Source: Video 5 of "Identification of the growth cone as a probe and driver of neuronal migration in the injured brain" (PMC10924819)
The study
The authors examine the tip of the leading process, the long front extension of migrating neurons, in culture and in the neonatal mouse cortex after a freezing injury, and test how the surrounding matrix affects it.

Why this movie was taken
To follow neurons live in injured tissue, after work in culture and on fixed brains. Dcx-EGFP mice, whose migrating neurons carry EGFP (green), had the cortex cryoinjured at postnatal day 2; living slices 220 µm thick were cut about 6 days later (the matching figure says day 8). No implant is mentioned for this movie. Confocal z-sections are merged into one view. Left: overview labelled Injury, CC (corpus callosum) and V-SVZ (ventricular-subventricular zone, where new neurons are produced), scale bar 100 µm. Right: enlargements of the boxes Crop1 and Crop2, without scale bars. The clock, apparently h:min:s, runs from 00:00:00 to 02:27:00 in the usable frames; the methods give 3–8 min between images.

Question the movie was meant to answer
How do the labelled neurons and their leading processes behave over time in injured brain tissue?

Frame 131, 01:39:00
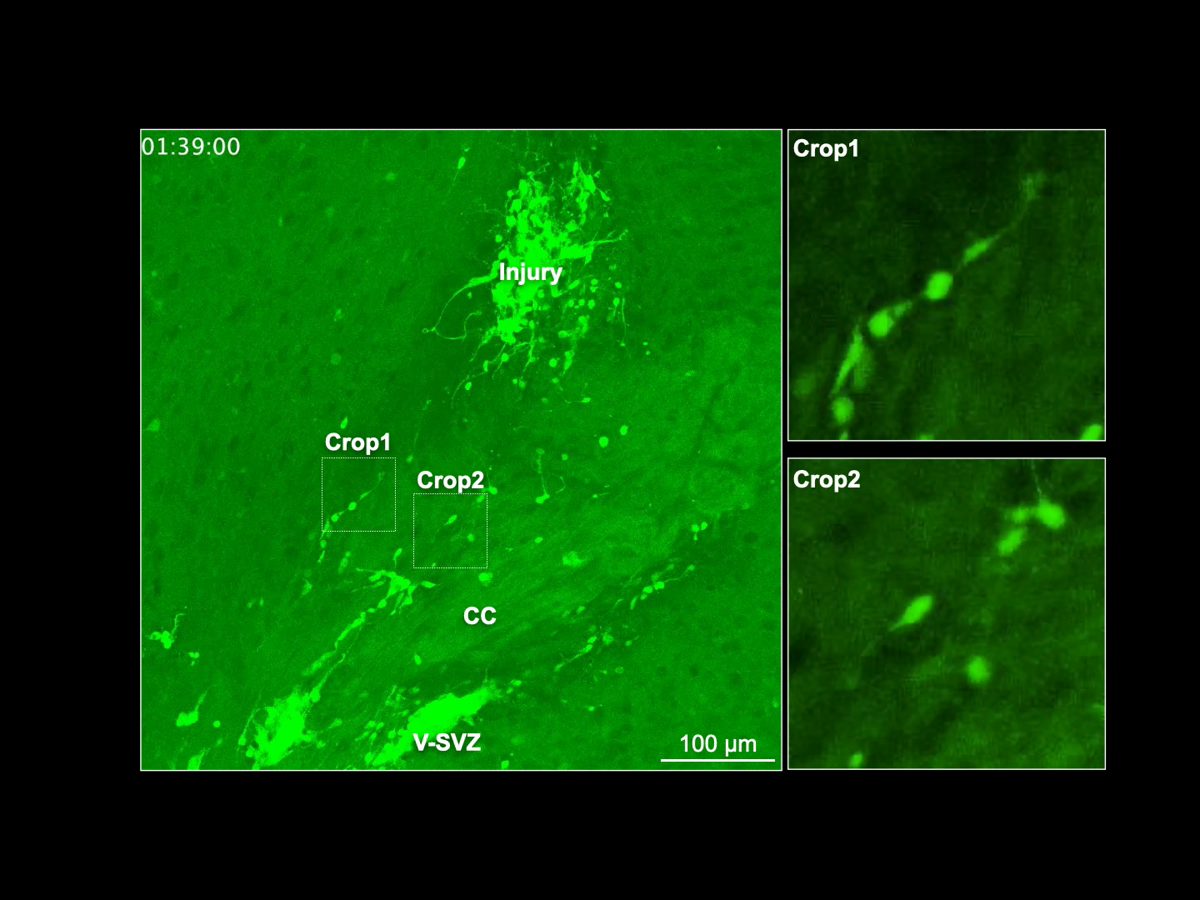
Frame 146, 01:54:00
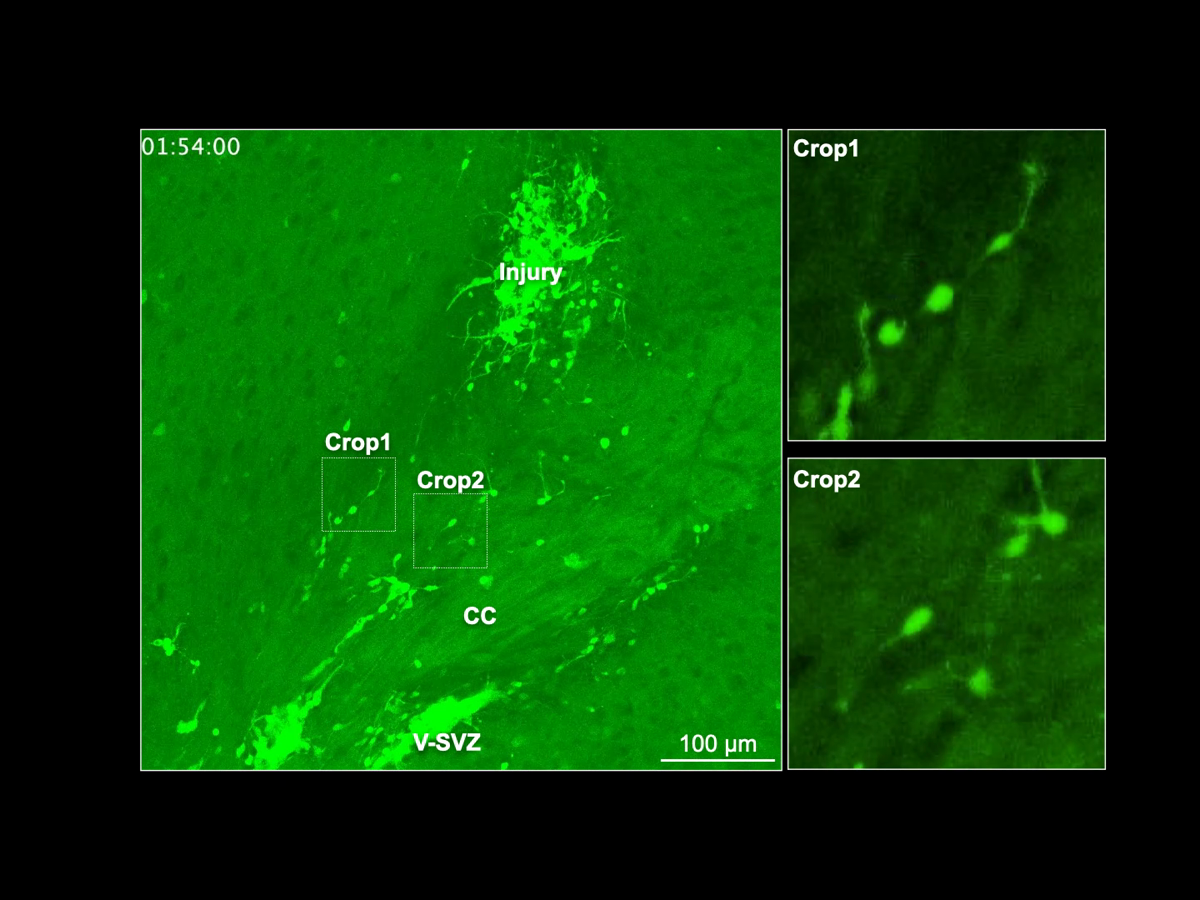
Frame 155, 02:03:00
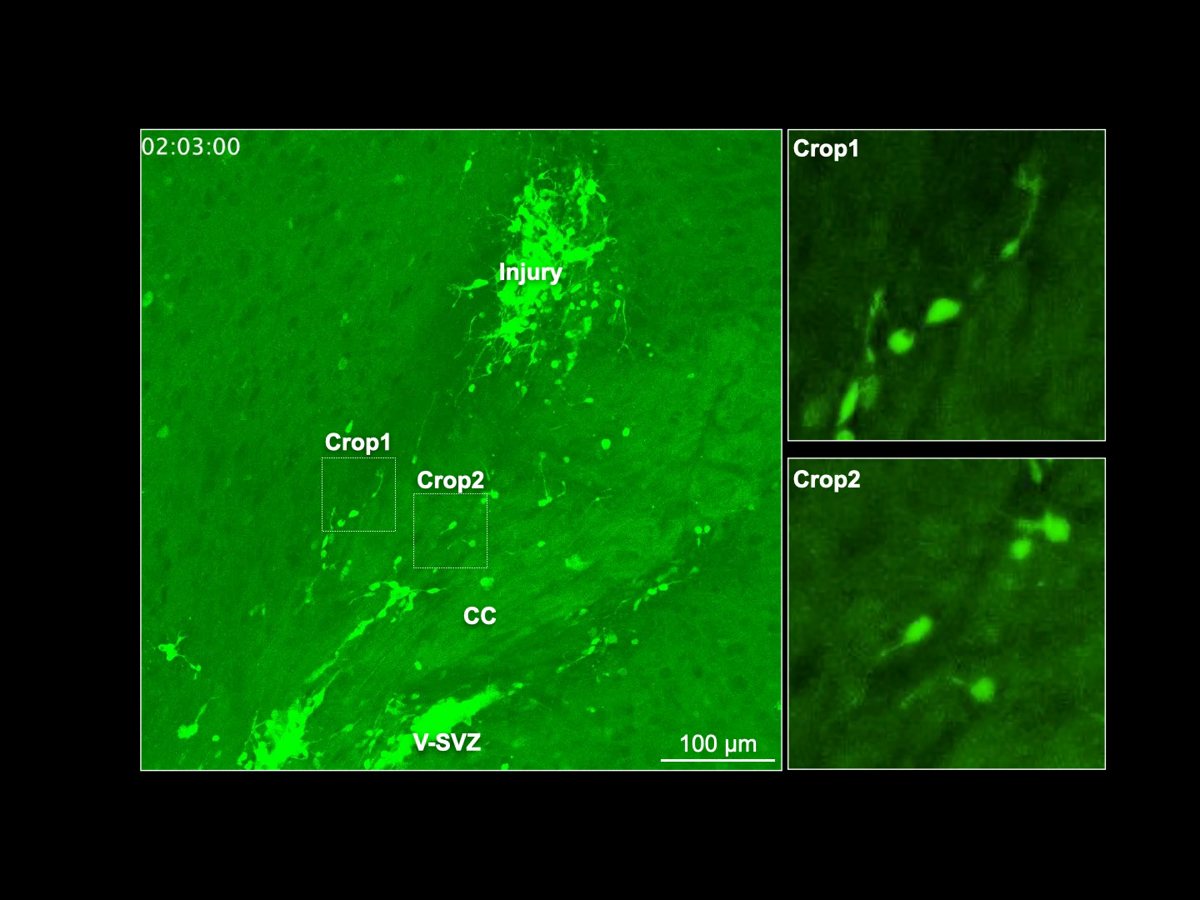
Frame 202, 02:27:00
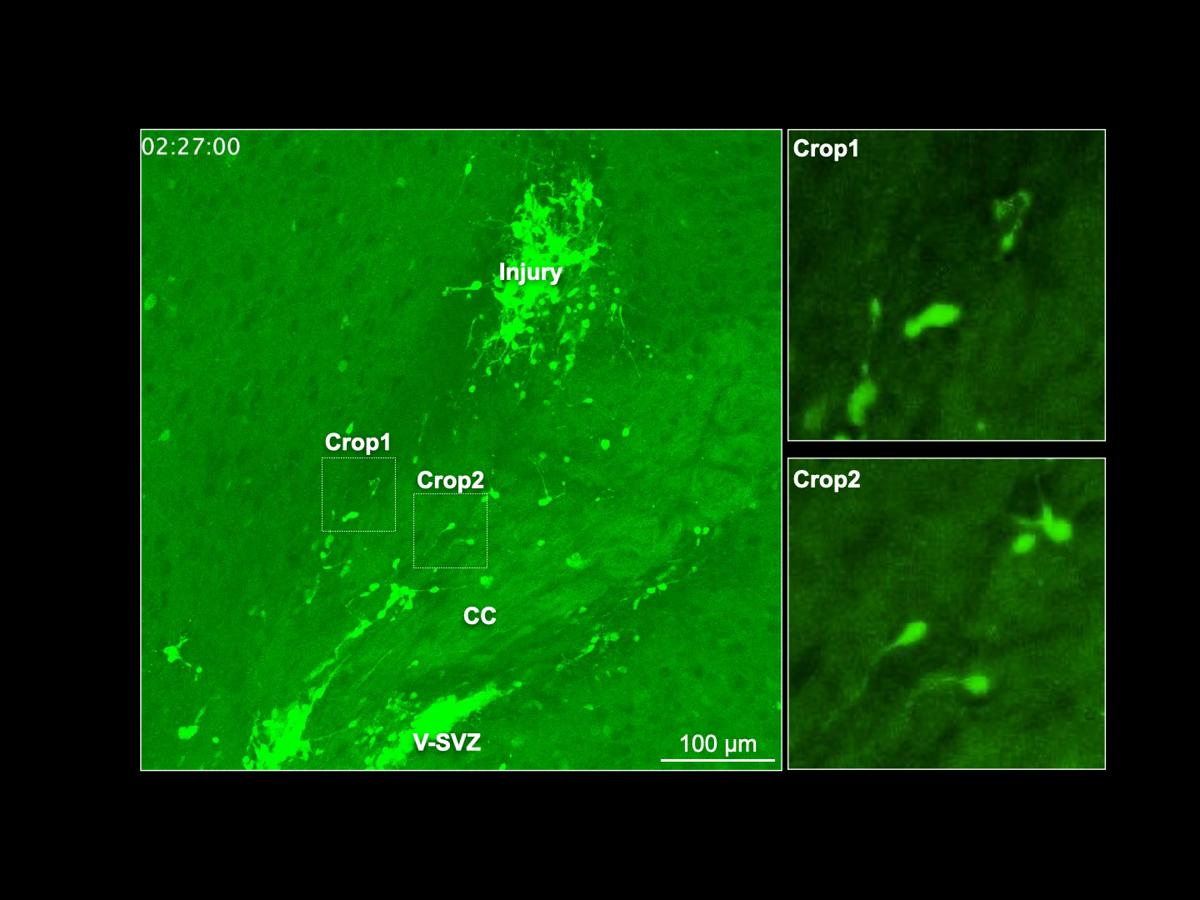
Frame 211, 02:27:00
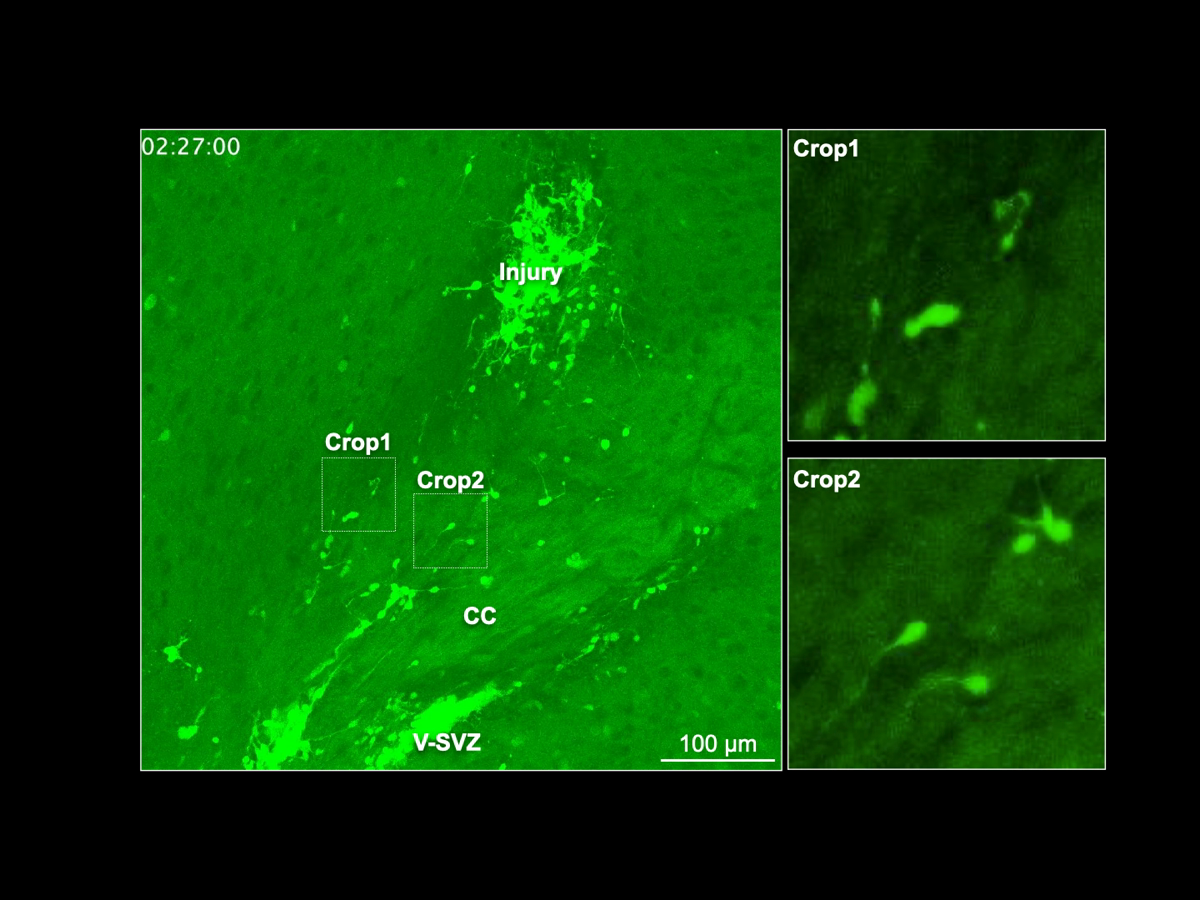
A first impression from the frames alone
The leading tip changes from a spread, advancing ending to a hook and then a small closed-looking loop as advance stops. Frames: the tip advances as a splayed, faint ending until about 01:54, becomes hooked by 02:03, and by 02:24-02:27 is shorter and looks like a small triangular or ring-shaped loop with a dark centre. Established knowledge: paused axonal growth cones can contain looped microtubules, and doublecortin binds microtubules, although the EGFP here is a reporter rather than a microtubule label. Inference: the tip may switch from a growth-cone-like state to a paused state, or curl around an unlabelled obstacle, rather than simply collapse into a bulb. This bears directly on whether a migrating neuron's tip reacts to injured tissue as an axon tip does.

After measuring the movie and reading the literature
Neuron's front tip bends back near brain injury
In one young neuron moving toward injured mouse cortex, the front tip stops advancing, pulls back and bends sideways into a hook that is open in the last image; the paper's own Figure 4j already shows this turn.

Migrating neurons steer with a growth cone at the end of the leading process. The question is whether this one switched into a looped, paused state near injury. The decisive tests (separate z-sections, stains for matrix or vessels, cytoskeletal reporters, later imaging) cannot be run on this movie, so cause and mechanism stay open. Everything below is one tip in one slice.

The change of shape is real. The tip climbs towards the cortex until about 111-114 min, wavers, and after 123 min retreats, about 33 pixels in all, roughly 7 µm on an approximate scale. A side arm is present by 120 min and swings down and left between 135 and 141 min. Background drift is below one pixel. Fluorescence in the tip window does not fall, although that window includes some shaft.

The loop is weaker. A new image comes only every three file frames and the last is held from frame 179, so the ring-like look rests on three images. Between the arm's end and the swelling, brightness drops to 43-56, near the background of 40, while both ends exceed 100. Against my reading, in two of the three images a faint rim, about 3.5-4 SD above background, does enclose the dark centre; in the last image nothing does. An open hook or two-lobed tip fits best.

Looping does not reliably mark stopping. In Movie 9 one neuron meeting a Gpc4-loaded fibre has a tip with a measurable hole, curls back in a hook at 04:54, and still has advanced by 06:32. That is one cell on a different substrate, so it narrows the idea without disproving it. Movie 8 shows tips expanding, narrowing and splitting; sampled frames of Movies 1 and 2 showed no such hook.

The simplest account is a growth cone that stops, partly retreats and redirects. Microtubule looping cannot be read from a reporter; the known case is looping inside an enlarged axonal growth cone (PMC4529215). An unlabelled obstacle or slack recoil could contribute. A role for chondroitin sulphate in this turn is untested here.

The source paper already presents the event. Fig. 4j shows the same tip with its hooked and two-ended stages (matched by eye) and says the growth cone changes direction. The movie legend says neurons turn back towards the V-SVZ. Splitting and retracting tips are routine in interneurons (PMC7642122). Only the name 'loop' is left, and it is the part least supported. Low interest.

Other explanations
1. Looped microtubules in a paused tip (first reader): about 3%. For: Wnt-treated, paused axonal growth cones form looped microtubules (PMC4529215). Against: that looping lies inside an enlarged growth cone; here the whole process bends, and EGFP is a reporter that cannot show microtubules. Untested directly.

2. Bending round an unlabelled obstacle (vessel, glia): about 15%. For: an arm curves round a dark area. Neither for nor against: the centre is at background at 173 (40 against 39) but above it later. Untested.

3. Two separate processes overlapping in depth: about 7%. For: merged z, one channel. Against: the arm appears joined to the same tip through the images from 120 to 147 min.

4. Passive recoil of a slack process: about 10%. For: the tip retreats and the process shortens. Against: the arm is present at 120 min, before most of the shortening, and its end moves sideways. Untested.

5. Drift, focus or compression alone: under 3%. Drift 0.7 px or less; the published figure has the same shape. Rivals 2 and 4 can coexist with the best explanation.

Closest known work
Nearest: PMC10924819 (source; passages, Fig. 4 and supplement pages opened): same cell, same tip, same turn. Left as new: only the word 'loop', which the pixels do not support as a closed ring.
PMC7642122 (opened, passages): migrating cortical interneurons extend and retract branches; control growth cones split 1.83 times per hour. Same: leading tips split and remodel. Differs: embryonic, no injury, no loop.
PMC4529215 (opened, passages): paused, enlarged axonal growth cones with looped microtubules after Wnt3a. Same: pausing. Differs: sensory axons, loops inside the growth cone.
PMC5842503 (opened, passages): chondroitin sulphate impairs neural stem cell migration through ROCK. Same: inhibitory matrix. Differs: no hooked tip in the passages read.
PMC11747130 (not opened; search listing only): neuroblasts in peri-injured cortex, gene expression.

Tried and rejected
Closed ring at the arm's brightness: 0 of 3 images; a faint link at 173 and 176 stays possible, and the last image is open. Persistence to frame 202: rejected, held image from 179. Drift: rejected. Two earlier trackers failed or followed the swelling and were replaced with a local-background version, whose leftmost point sometimes falls on the shaft at the window edge (96, 105-117 min); only the topmost point is used there. Automatic scale-bar detection failed. A loop as a sign of stopping: not a rule, since a Movie 9 tip with a hole and then a hook advanced.

